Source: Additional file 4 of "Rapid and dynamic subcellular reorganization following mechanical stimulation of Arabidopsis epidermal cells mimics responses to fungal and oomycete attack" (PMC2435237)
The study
The authors touch the outer surface of living Arabidopsis thaliana cotyledon epidermal cells with a fine glass or tungsten microneedle. They film GFP-tagged actin, microtubules, endoplasmic reticulum or peroxisomes, to test whether gentle physical pressure, such as a pathogen might exert, affects the inside of the cell.

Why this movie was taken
It is one of several actin recordings. The plants express hTalin-GFP, which labels actin microfilaments (green). Single panel, confocal. Each image is a projection of five optical sections through the cortical cytoplasm under the outer epidermal wall, with about 20 s between most images. It starts just before a tungsten needle touches the cell and ends 28 min later; playback is about 150 times real time. The opaque needle blocks the view behind it and is described as a V-shaped shadow. No clock or scale bar is seen in the first and last frames. Unsure: the caption gives 73 images but the file has about 53 distinct ones, the number given for Additional file 3, a similar 28-min tungsten-needle actin movie (six sections, 20–25 s apart).

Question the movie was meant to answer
Does the actin array in the cell change when the needle touches its surface, and if so where, when and how?

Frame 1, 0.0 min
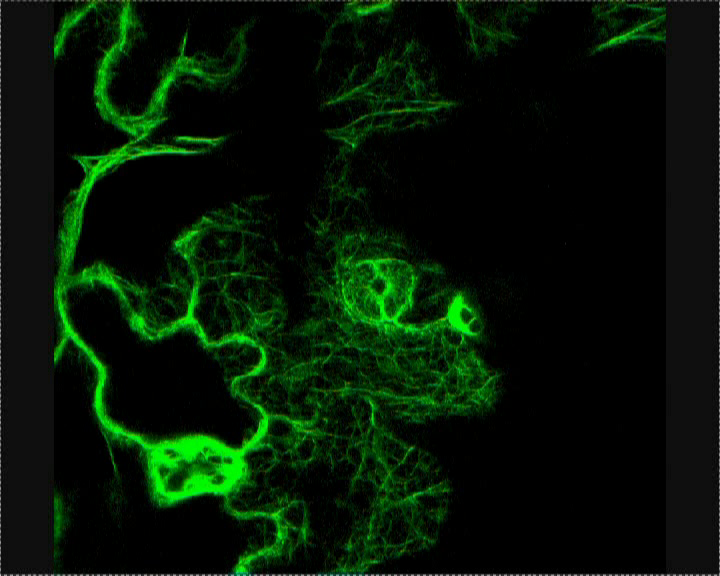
This is the living epidermis of a cotyledon, a sheet of interlocking, lobed pavement cells with stomata and smaller cells among them. In each pavement cell a large vacuole presses a thin layer of cytoplasm against the wall. Actin filaments in that layer serve as tracks for myosin-driven organelle movement and vesicle delivery. hTalin-GFP binds these filaments, so its signal reports where they lie and how heavily they are bundled, though in pollen tubes strong expression of a talin marker itself promotes bundling [PMC5540898].

Before contact, the central pavement cells carry a fine, branching actin meshwork across the outer cortex, with a few thicker cables and no obvious focus. Toward the left, actin appears mainly as bands following the wavy side walls, probably because the optical sections there pass below the outer cortex into the vacuole, so the empty interiors need not lack actin. A rounded pair of cells around a small dark pore is probably a stoma. Two small, intensely labelled cells may belong to the stomatal lineage, their denser cytoplasm less diluted by vacuole.

The needle will test whether pressure on the wall, without penetration, reorganizes this array. A local response should gather actin beneath the contact site; ordinary remodelling should continue elsewhere. A dark wedge tapers into the cell beside the stoma and is probably the shadow of the approaching needle, so contact is likely just beyond its tip, where the mesh is no denser than in the rest of the cell.

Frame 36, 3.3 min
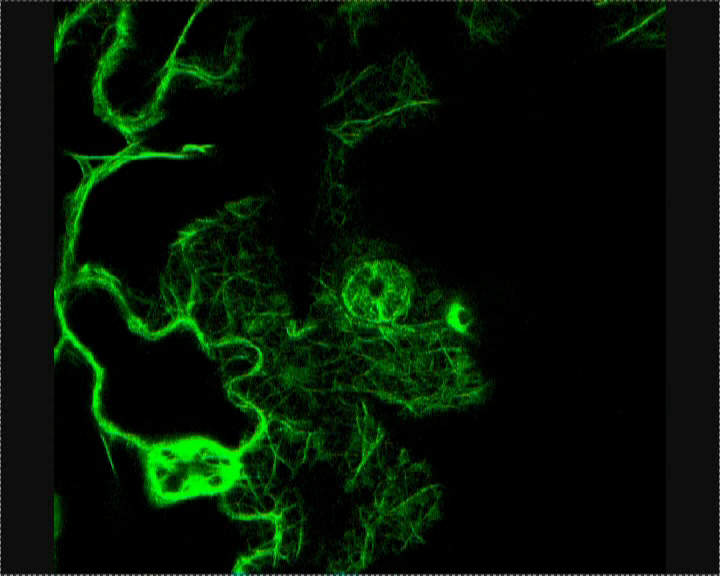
The pavement cell beside the stoma is probably beginning to gather actin at the contact site. The needle's tapering shadow is now sharper and ends inside this cell, between its far lobe and the broad part that runs beneath the stoma, so the likely site can be identified. A small, hooked actin bundle condenses just beyond the tip, faint at about 2.2 min and distinct by 3.3 min, by which time signal at the site has about doubled. New polymerization, bundling of existing filaments or their transport could each produce it; hTalin-GFP cannot separate these. A hazy patch deeper in the same cell, visible since about 0.6 min, may be denser cytoplasm or unresolved fine actin, and its link to the needle is uncertain.

Elsewhere, fine filaments rearrange between frames without an obvious focus, consistent with ordinary turnover and streaming. The stoma's changed outline and the widening gap in the cell below appear largely by 1.7 min, suggesting a shift in the optical plane, perhaps as the tissue was pressed, rather than actin loss. One small focus is not yet proof of a response; it must persist or grow.

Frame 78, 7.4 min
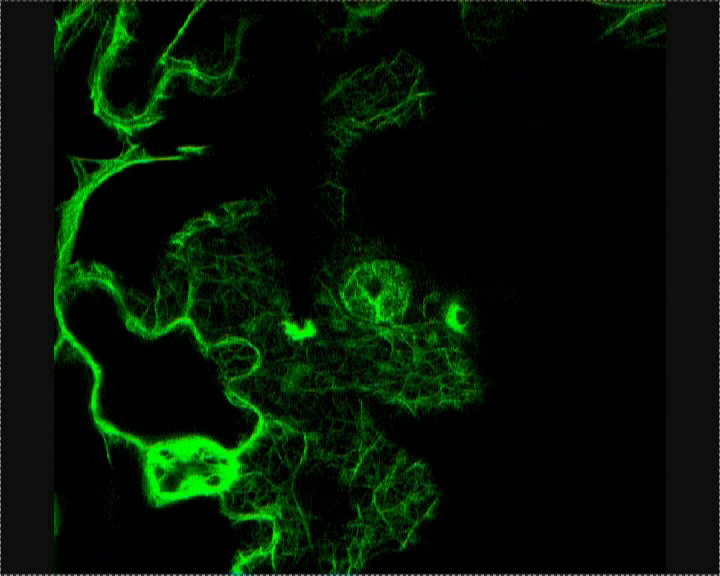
The touched pavement cell is mounting a local actin response at the needle tip. The faint hook becomes a compact, intense patch between about 4.0 and 5.4 min, persists, then broadens by 6.7–7.4 min into a shallow cup around the tip. Its footprint nearly triples between 3.9 and 7.4 min, to about two fifths of the stoma's width. This growth meets the earlier test and makes random filament turnover an unlikely explanation. The cup could follow the pressed membrane, but the opaque needle hides actin behind it and may carve that outline.

Pressure on the wall and plasma membrane is probably being converted into local actin nucleation, bundling or capture. Meanwhile the mesh across the touched cell dims by roughly a fifth from 2.2 to 7.4 min, while most actin in the neighbouring cells keeps its brightness. Filaments or subunits may be drawn from that mesh, but a cell pressed slightly out of the optical sections would dim too. No cables converge on the patch, no comparable focus forms elsewhere, and the deeper hazy patch does not grow in step. In Arabidopsis cells attacked by powdery mildew, an actin patch forms first around the penetration site and is needed for transport toward it and for papilla formation [PMC9531028]; neither is labelled here.

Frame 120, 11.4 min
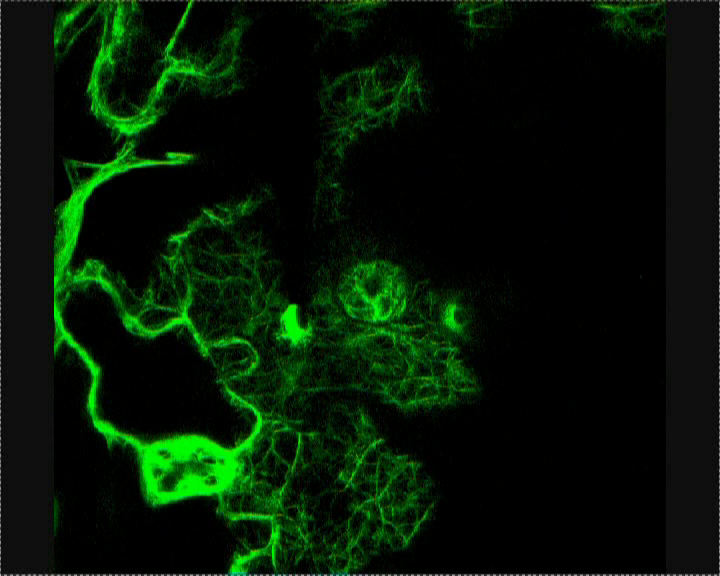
The touched pavement cell enlarges and reorganizes its actin response at the contact site. The cup fills in from about 8.7 min and is a compact, solid patch by 9.4 min, which persists through 10.7 min. Its footprint grows by about 60% from 7.4 to 9.7 min while a densely labelled small cell nearby does not change, so this is real accumulation in the plane seen. The shadow stays in place meanwhile, so sideways needle movement is not needed to explain the filling, although a slight lift could still have uncovered actin. Either way, the cup was not a stable structure.

By 11.4 min the patch is taller and narrower along one side of the tip. The stoma and side walls are steady at that step, so local reshaping is more likely than a focal shift. The touched cell and its neighbours all brighten together at about 10.2 min, by an eighth to a third. That is a change in imaging or focus, so the fuller look of the cell below and the recovery of the touched cell's mesh after it are not evidence of new actin.

No cables converge on the patch. Near a wall lobe away from the tip, a small fan of filaments forms and rearranges within minutes, as expected of ordinary turnover. The patch outlasts that, suggesting that continued contact maintains it.

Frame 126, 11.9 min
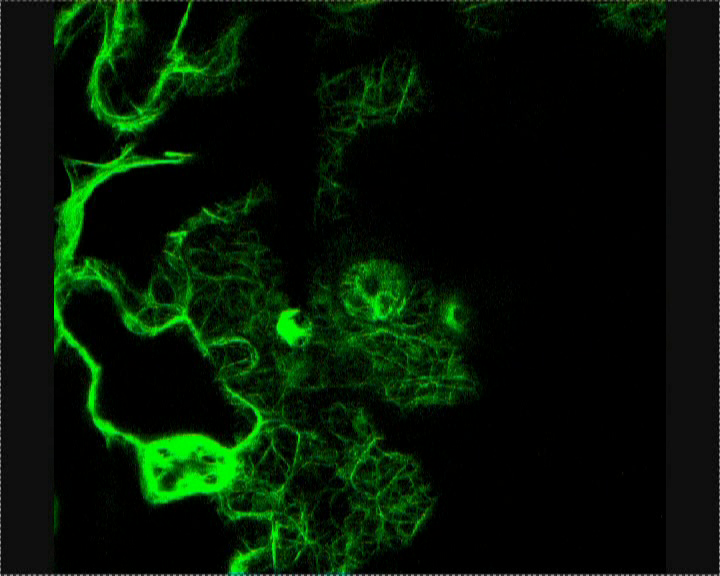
The touched pavement cell keeps its actin response confined to the contact site but reshapes it again within one imaging step. The tall, narrow patch shortens and broadens into a rounded mass at 11.9 min, and a thin actin rim now curves around a dark hollow on its other side, almost closing a ring. The short filaments that fringed its lower edge are less evident. Actin could be turning over quickly and reassembling around the pressed membrane. A small needle movement could also have changed which part is visible, so the hollow need not lack actin.

The side walls stay in place and the cell below keeps its filaments, so a large tissue shift is unlikely, although the stoma's altered texture leaves room for a slight focal change. Fine filaments in both cells rearrange in the same step without forming a second focus, and no cables converge on the patch. This favours local assembly or bundling, probably fed by the ordinary dynamic mesh.

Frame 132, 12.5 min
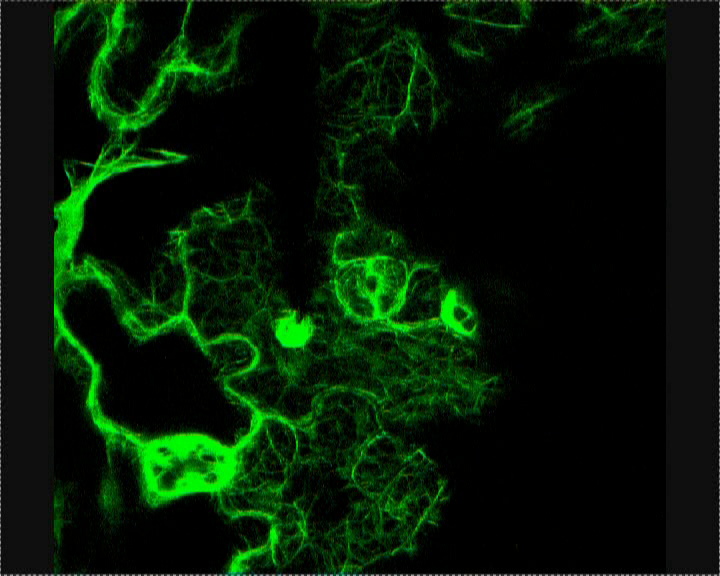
The touched pavement cell still concentrates actin at the needle tip, but in this single step the optical sections now probably pass deeper into the tissue, so most of the apparent change is not remodelling. Both guard cells of the stoma are now outlined around a central pore, confirming its identity. Actin along the wavy boundary with the cell below comes into view, and the small cell beside the stoma shows dense, strongly labelled cytoplasm around dark, probably vacuolar, compartments.

At this level the hollow beside the patch is gone. The patch is a rounded, solid mass with a small notch and short filaments facing the tip. The simplest reading is a bowl of actin lining the indented cortex, open toward the needle and closed beneath it, although rapid filling or a needle movement remains possible. The fine mesh still sends no obvious cables to the patch, and no second focus appears in this cell, so the response stays local.

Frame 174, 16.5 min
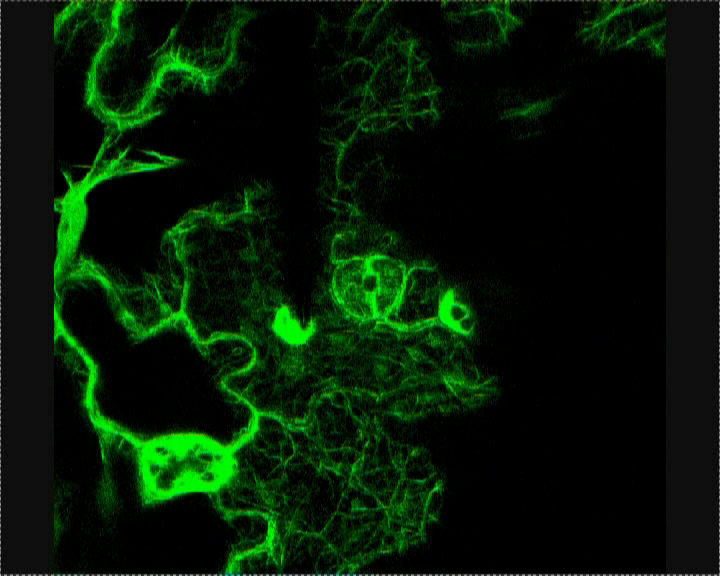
The touched pavement cell keeps its actin patch at the contact site but continually rebuilds it. The notched mass closes over at about 13.9 min around small dark spaces. It becomes compact by 15.2 min, then tall and lopsided, with short filaments fraying from its far side at 15.9 min. By 16.5 min it is a solid, asymmetric cup open toward the needle.

The guard cells, side walls and needle shadow all hold steady through 16.5 min, so focus drift or sideways needle movement explains these changes poorly, and the fixed bowl I proposed at 12.5 min now looks too static. Rapid filament turnover and rebundling under sustained pressure fit better, although small vertical movements of the tip could still mould or uncover the patch.

Over the same minutes the mesh in the touched cell's far lobe, on the stoma-free side of the needle, loses about two fifths of its signal, while the cell below stays nearly level. Actin may be leaving that lobe or the lobe may be sinking out of the sections. In the cell below, looping filaments give way to a straighter, branching mesh without a dense focus, as ordinary remodelling would produce. The haze beneath the contact site is brighter than before the plane shifted and now fills the space up to the patch, but it then stays nearly level, and no cables converge on the patch.

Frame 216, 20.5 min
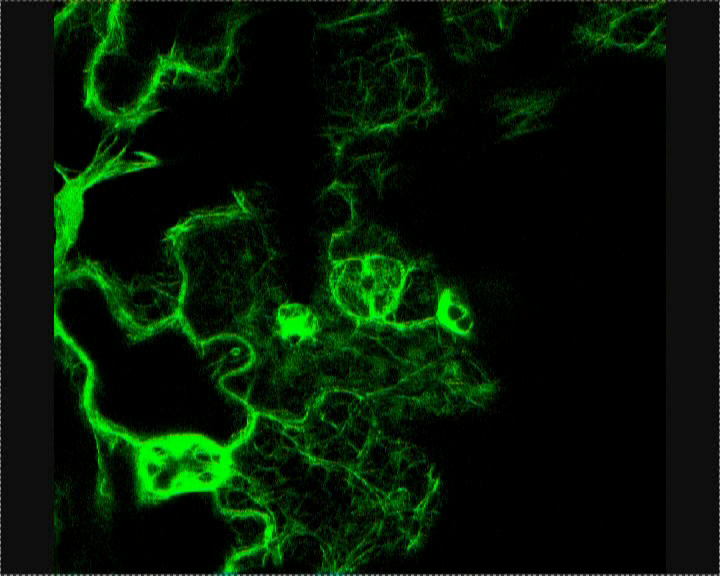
The touched pavement cell still holds its actin at the contact site, but the dense patch is opening internally. It stays a solid cup through 17.9 min, closes toward the needle by 18.5 min, then encloses small dark spaces that enlarge by 19.9 min. At 20.5 min a thin, looped actin rim borders these spaces on the needle side, above a smaller dense core with short filaments at its edge. The footprint of the dense patch is largest at about 19 min and shrinks by about a quarter as it opens.

Actin may be reassembling around organelles, vesicles or pressed membrane, none of which is labelled. The needle shadow stays in place, so sideways movement is unlikely to cause the opening. One such step is not yet evidence that the response is waning.

The haze beneath loses its distinct outline but remains about a quarter brighter than the mesh elsewhere in the cell, so it has spread more than vanished. It could be fine actin around the patch or thicker cytoplasm. In the cell below, part of the mesh gives way to a longer oblique cable, and new fine cables cross the touched cell's far lobe. Neither forms a comparable focus or clearly leads to the patch.

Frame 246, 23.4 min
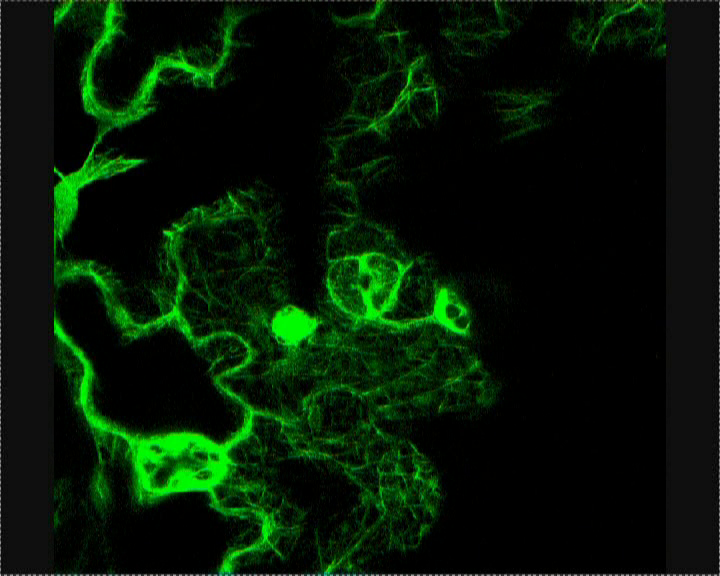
The touched pavement cell renews its actin response at the contact site, so the opening seen at 20.5 min was a brief rearrangement and not the start of decline. By 21.5 min the looped rim is gone and the patch is tall with a dense base. It condenses into a solid oval by 22.0 min, spreads sideways with a looser flank at 22.9 min, and is a broad, rounded mass by 23.4 min. Its footprint recovers by about two fifths to match or slightly exceed the earlier maximum, so the area of dense actin is near a ceiling, although saturation hides any change in density. Filaments are probably being continually rebuilt and rebundled while contact lasts.

In the same cell's lobe on the stoma-free side of the needle, fine curved filaments become clearer from 22.5 min without obviously leading to the patch.

The cell below gives a useful comparison. Its long oblique cable runs into a node from which filaments radiate like a loose star, clearest from 21.1 to 22.5 min. The star fades from 22.9 min and has dissolved into mesh by 23.4 min without ever condensing into a patch. An untouched cell can therefore converge filaments for a few minutes; what sets the touched cell apart is the density and persistence of its focus. A gap widens below at 23.4 min as the stoma's outline changes, suggesting a focal or tissue shift more than actin loss, and this may hasten the star's loss from view.

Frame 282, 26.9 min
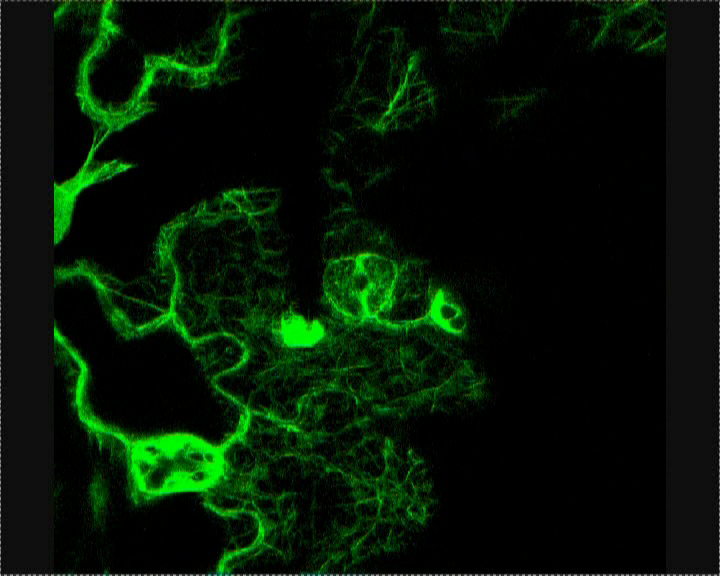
The touched pavement cell is still actively maintaining its actin patch late in the recording, with no sign that it has adapted to the needle. The rounded mass opens a notch toward the needle at 24.0 min, flattens into a compact oval by 25.1 min, and is again a notched cup at 26.3–26.9 min. The cup has now formed and filled several times, suggesting rapid filament turnover around pressed cortex, although needle movement could also carve the notch. By 26.9 min the patch lies slightly nearer the stoma while the surrounding walls shift the other way. Actin may therefore be following the tip as the tissue slips beneath it, but asymmetric growth could look similar.

Fine filaments refill much of the gap in the cell below by 25.7–26.9 min, and its lobe becomes a mesh of shorter, branching bundles. Remodelling, perhaps with slight refocusing, explains this. No cables converge on the patch and no second focus forms, so the strong accumulation stays local.

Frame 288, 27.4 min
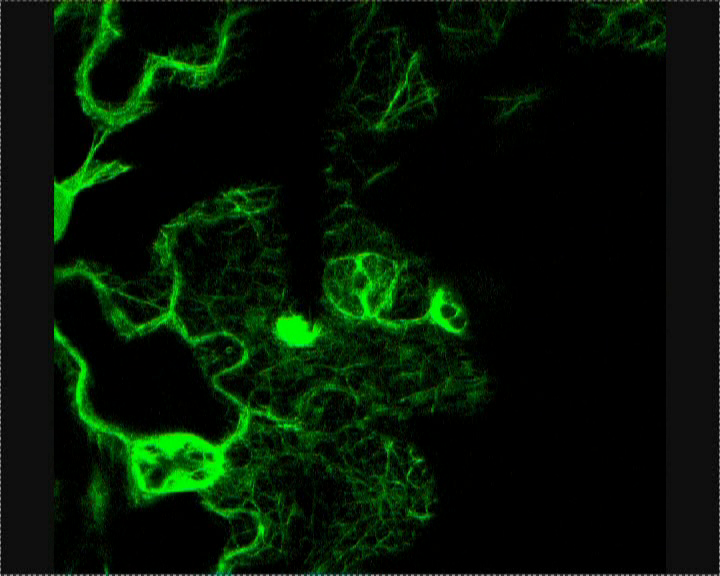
The touched pavement cell keeps its dense actin patch late in the recording and is still reshaping it. The notch stays nearly in place beneath the tip, while the bulk of the patch becomes rounder on the side away from the stoma and the stoma-side arm thins. The side walls, stoma and needle shadow barely move, so actin is probably being redistributed or rebuilt around the pressed cortex. This reverses the small shift toward the stoma seen at 26.9 min, so that step was probably part of the patch's repeated side-to-side reshaping. Over the whole contact, however, the tissue has slid slowly past the needle by about a sixth of the stoma's width and the patch has stayed at the tip, which still favours actin following the contact site.

Away from contact, fine filaments in the touched cell and bundles in the cell below rearrange with no new dense focus and no cables converging on the patch. A straight bundle that recently appeared in the neighbour across the side wall persists. Sustained contact thus accompanies a local, persistent but dynamic response against ordinary remodelling elsewhere. Without needle withdrawal, its reversibility remains untested.

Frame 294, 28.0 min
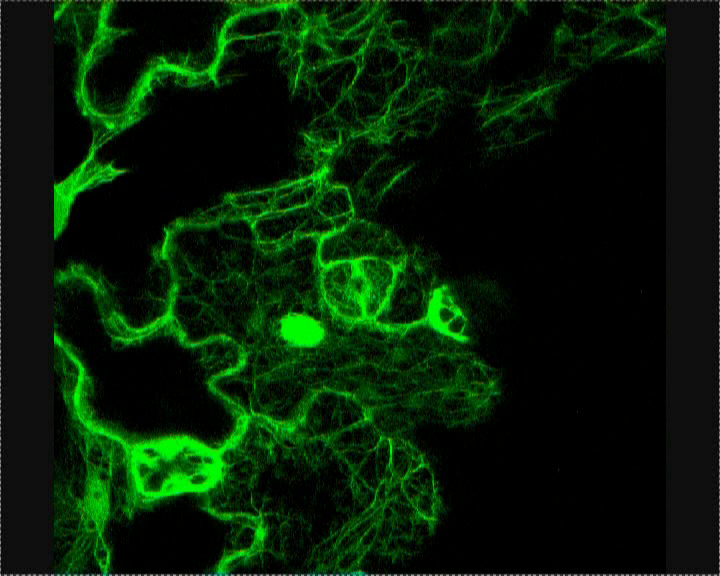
The needle has evidently been withdrawn or lifted clear by 28.0 min: its shadow is gone, and the touched pavement cell still holds its dense actin patch. The cell looks intact, with fine cortical actin where the shadow lay and continuous actin along the small cells uncovered near the stoma. These features were probably hidden before, not newly assembled.

The patch is now a smooth, solid oval, filled where the notch had been, and its footprint is within the range of the preceding minutes. The tip was therefore probably masking actin in the last notch, although rapid filling on release remains possible. Masking cannot account for the whole history: earlier the patch closed and reopened while the shadow stood still, so filament turnover remains a likely part of those changes.

The newly visible cortex shows no cables converging on the patch, strengthening the case for local assembly or bundling. Actin looks brighter and cell boundaries clearer across the field, which suggests a focal or tissue shift as the pressure came off. The accumulation outlasts contact at least briefly, but one image cannot show whether it will disperse.

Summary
Pavement cells line their outer wall with thin cytoplasm containing an actin network that guides streaming and secretion. At 0.0 min the central cell carried a fine mesh without a focus. Under the needle it gathered actin at the tip: a faint hook at about 2.2 min, distinct by 3.3 min, became an intense patch by 5.4 min and a shallow cup by 7.4 min. The patch's footprint grew about fourfold between 3.9 and 9.7 min and levelled off by about 18–23 min at roughly three fifths of the stoma's width. From 9.4 to 27.4 min it persisted, alternating between solid and notched or ring-like forms. Many of these changes came while the needle shadow and stoma were steady, so filament turnover is likely, although the opaque tip hid part of the outline. At 28.0 min, with the shadow gone, a dense oval remained in an apparently intact cell. Elsewhere the mesh kept remodelling, and no cables visibly converged on the patch. Local assembly, bundling or capture of actin is therefore likely, though hTalin-GFP cannot separate these.

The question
Yes: the actin array changes where the needle presses. The movie clearly answers where and roughly when, but only partly how. The site has no focus at 0.0 min, a distinct one at 3.3 min, and a dense patch at 11.4, 16.5 and 23.4 min and after the shadow clears at 28.0 min. The exact moment of contact is not visible, so the true delay is unknown. Times are approximate: the file holds about 50 distinct images, fewer than its caption states. Saturation prevents measurement of total actin, and a general brightening at 10.2 min and a focal change at 12.5 min make later growth less certain than earlier growth. The touched cell's mesh dimmed by about a fifth as the patch formed while most neighbouring actin did not, which could mean supply from the mesh or a cell pressed out of the sections. This is one cell, without an untouched actin control or follow-up after withdrawal. In a companion recording, thick cables do align near the contact site, so their absence here suggests that cable focusing is not required for a patch.

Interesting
1. The patch tracks the needle and not a fixed cortical address. The tissue slides past the tip throughout contact, by about a sixth of the stoma's width, yet the patch stays under the shadow. Filaments may rebuild at newly pressed cortex; dragging is possible. Moderate to good confidence. Test: step the needle sideways and photobleach part of the patch.

2. The patch survives at least briefly without the needle. This could reflect slow disassembly, continued signalling or hTalin stabilization. Persistence is clear, its cause unknown. Test: film longer after withdrawal, using Lifeact or fABD2 and latrunculin.

3. Only the touched cell forms a dense, lasting focus. The cell below briefly made a loose star of converging filaments, clearest at 21.1–22.5 min, which dissolved by 23.4 min without condensing. Convergence alone is thus not specific to touch; density and persistence are. In powdery mildew attack, an actin patch forms first and radial bundles anchored to it come later [PMC9531028]; this cell shows only the patch. Moderate confidence, because the shadow hid some neighbours. Test: combine actin with calcium reporters, and touch cells at different distances from their shared walls.

